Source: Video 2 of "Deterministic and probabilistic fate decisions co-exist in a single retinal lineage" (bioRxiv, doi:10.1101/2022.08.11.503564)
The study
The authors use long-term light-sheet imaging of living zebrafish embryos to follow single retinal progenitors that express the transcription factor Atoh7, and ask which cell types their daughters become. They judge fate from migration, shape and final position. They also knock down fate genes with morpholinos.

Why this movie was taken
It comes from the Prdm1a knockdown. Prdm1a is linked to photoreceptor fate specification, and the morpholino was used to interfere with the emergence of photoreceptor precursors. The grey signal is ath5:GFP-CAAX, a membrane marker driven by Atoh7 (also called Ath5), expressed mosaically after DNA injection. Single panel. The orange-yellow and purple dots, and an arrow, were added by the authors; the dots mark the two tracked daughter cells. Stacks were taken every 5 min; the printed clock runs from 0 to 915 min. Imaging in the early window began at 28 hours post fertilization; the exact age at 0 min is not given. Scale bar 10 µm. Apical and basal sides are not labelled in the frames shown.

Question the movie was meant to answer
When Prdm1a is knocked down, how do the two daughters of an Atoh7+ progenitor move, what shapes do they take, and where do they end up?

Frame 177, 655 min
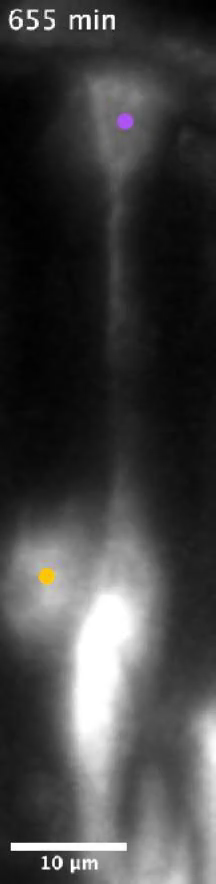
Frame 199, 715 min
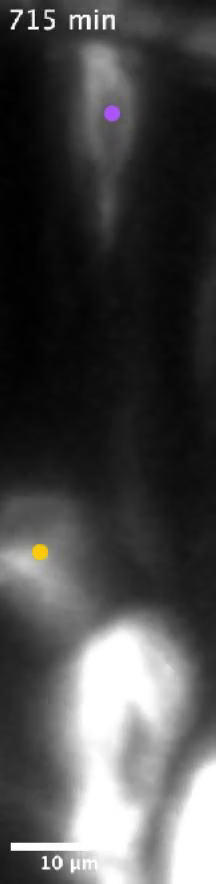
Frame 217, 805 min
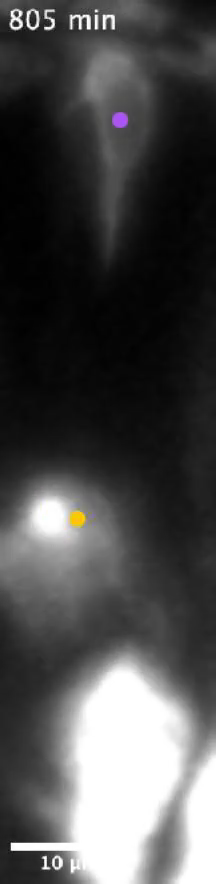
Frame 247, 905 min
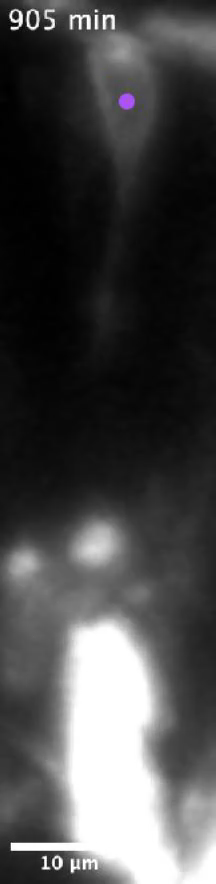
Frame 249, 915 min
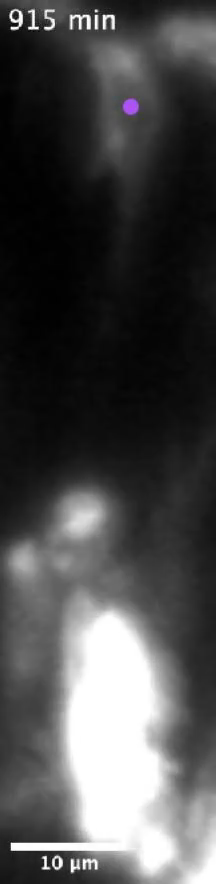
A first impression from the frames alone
The basal daughter may break up into small rounded bodies rather than mature. Seen: a rounded soma at 790 min has a very bright focus at 805 min. It is lumpy at 820 min and a ragged patch at 845 min, and from about 875 min separate rounded bodies 2-3 µm across are present, one faint body roughly 10 µm further apical. The authors' dot is last placed at 815 min. Known: dying neurons condense and bleb into bodies that neighbours or phagocytes clear, and morpholinos can cause off-target death. Inference: the sequence from focus to lumps to separate bodies fits cell death. If so, the inhibitory-neuron label rests on the cell's earlier behaviour, and the pair's outcome would include cell loss. Overlapping labelled cells or a developing amacrine arbor seen end-on remain possible.

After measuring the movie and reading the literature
Cell called an inhibitory neuron may break up
In the one Prdm1a-knockdown movie, one cell that the authors call an inhibitory neuron turns lumpy and is replaced in the picture by separate bright bodies about 2.5-3 micrometres wide for the last 50-60 minutes; this looks more like a dying cell than a maturing one, but death and its cause were not tested.

Count and limits first. This is one cell in the only Prdm1a-knockdown movie. No death label, nuclear label or toxicity control exists, and automatic tests for loss of the soma were inconclusive. Death is therefore inferred, and its cause is untested.

What is seen. The apical sister stays at the apical surface; the basal sister (orange dot) settles above a bright ganglion-like cell. At about 785-800 min it is a rounded soma with a partly dark centre. At 805 min it holds a saturated focus, by 820-845 min it is lumpy, and from about 855-865 min to 915 min separate round bodies occupy the place. The main body is mostly 2.5-2.9 µm wide, a second is 2.2-2.9 µm, and a faint third lies about 11 µm further apical at 875 min. The main body shifts about 4 µm in one 5-min step relative to the ganglion-like cell. The apical sister stays equally sharp, so this is not defocus. Frames 236-246 are one frozen picture, and a smaller focus exists already at 715-730 min.

Comparison. In 5 of 5 clips of the other movies both dots last to the final frame; here the basal dot stops at frame 219. The control amacrine cell also turns ragged and bright, but ends as one hollow soma with a basal arbor. Four of four control inhibitory neurons in Supplementary Figure 1 keep a soma. These controls end earlier than the break-up: 670 min or less against about 805 min.

Interpretation. Apoptosis-like fragmentation is the best reading (about 60%). Against it: averaged sub-stacks, the crop edge, a persisting haze, a thread at frame 236, and a body counter that scores the control arbor as highly. The rivals are departure from the displayed volume and a living multipolar neuron.

Source paper. Figure 2F is this cell: 'IN' is printed on the mottled patch at 13:45, and two round bodies appear without comment at 15:05. My searches found no death reported in morphants. The fate rule uses migration and position, so the identity may be right even if the cell dies; survival is what is not shown. Another morphant amacrine cell is intact at 8:15, and INL thickness is unchanged, so no general loss is claimed.

Known biology. Death and clearance of inner retinal cells (PMC10820749) and morpholino-induced neural death (PMC1877875) are established. What remains is one probable death in a lineage-tracked morphant cell: a caution about an example, not a mechanism. A nuclear label with annexin V in the full stack, p53 suppression and a prdm1a mutant would settle it.

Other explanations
1. The cell leaves the displayed sub-stack or crop, and debris or another labelled cell takes its place (about 20%). For: crop edge, averaged sub-stacks, manual drift correction, persisting haze, a faint third body near the left edge. Against: lumps arise within the soma outline over consecutive frames.
2. Living multipolar inhibitory neuron with processes or arbor seen end-on (about 15%). For: inhibitory neurons go multipolar; ragged clumps in the control AC; the compact-body counter scores up to 5 in that AC; thread at frame 236. Against: bodies look detached and lie at or apical to the former soma, and no soma can be made out by eye after about frame 226, whereas the control arbor is basal to an intact soma.
3. A phagocyte carrying GFP debris (about 5% alone; compatible with death as its clearance step). For: independent motion; microglia are in the retina, about 30 by 48 hpf. Against: no phagocyte marker, and lumps start in the tracked cell.

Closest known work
Nearest: PMC10820749 (passages read): live imaging of apoptotic cells in the zebrafish retina from about 58 hpf, with inner-retinal death, engulfment and splitting of cargo by Müller glia. Same tissue and kind of event; it is unperturbed, annexin-labelled and without tracked sisters. What is left as new is only one probable death in a lineage-tracked Prdm1a-morphant cell.
PMC1877875 (passages read): morpholino off-target p53-dependent neural apoptosis with small heads and eyes; a plausible cause, not Prdm1a or single-cell.
PMC8940179 (passages read): Strip1 loss, RGCs are born and then die by apoptosis; another gene and cell type.
PMC4529032 (passages read): normal multipolar migration of inhibitory neurons; basis of rival 2.
PMC8651297 (passages read): microglia in the retina at these ages.
PMC2958845 (abstract only): p53-mediated retinal apoptosis without Shh.
Searches on Prdm1/Blimp1 retinal death returned no match; the published version of the preprint was not found.

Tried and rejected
- Compact-body counter: 0 in sampled frames 150-189 and up to 3 in frames 230-235, but up to 5 in the control AC, so the count does not separate death from arborization.
- Half-maximum and fixed-threshold areas: no clean fall; confounded by haze and peak brightness.
- Ring score for a hollow soma: failed its positive control (apical sister <=0.02) and gave its highest basal score, 0.31, at frame 236, in the gap between the bodies and the ganglion-like cell. It neither shows nor excludes a dim surviving soma.
- Global defocus: rejected. Repeated frames: 236-246 are a freeze, but the sequence does not depend on them.
- Dot persistence as a test: 5 of 5 other clips keep both dots, but this records the authors' annotation, not survival as such.

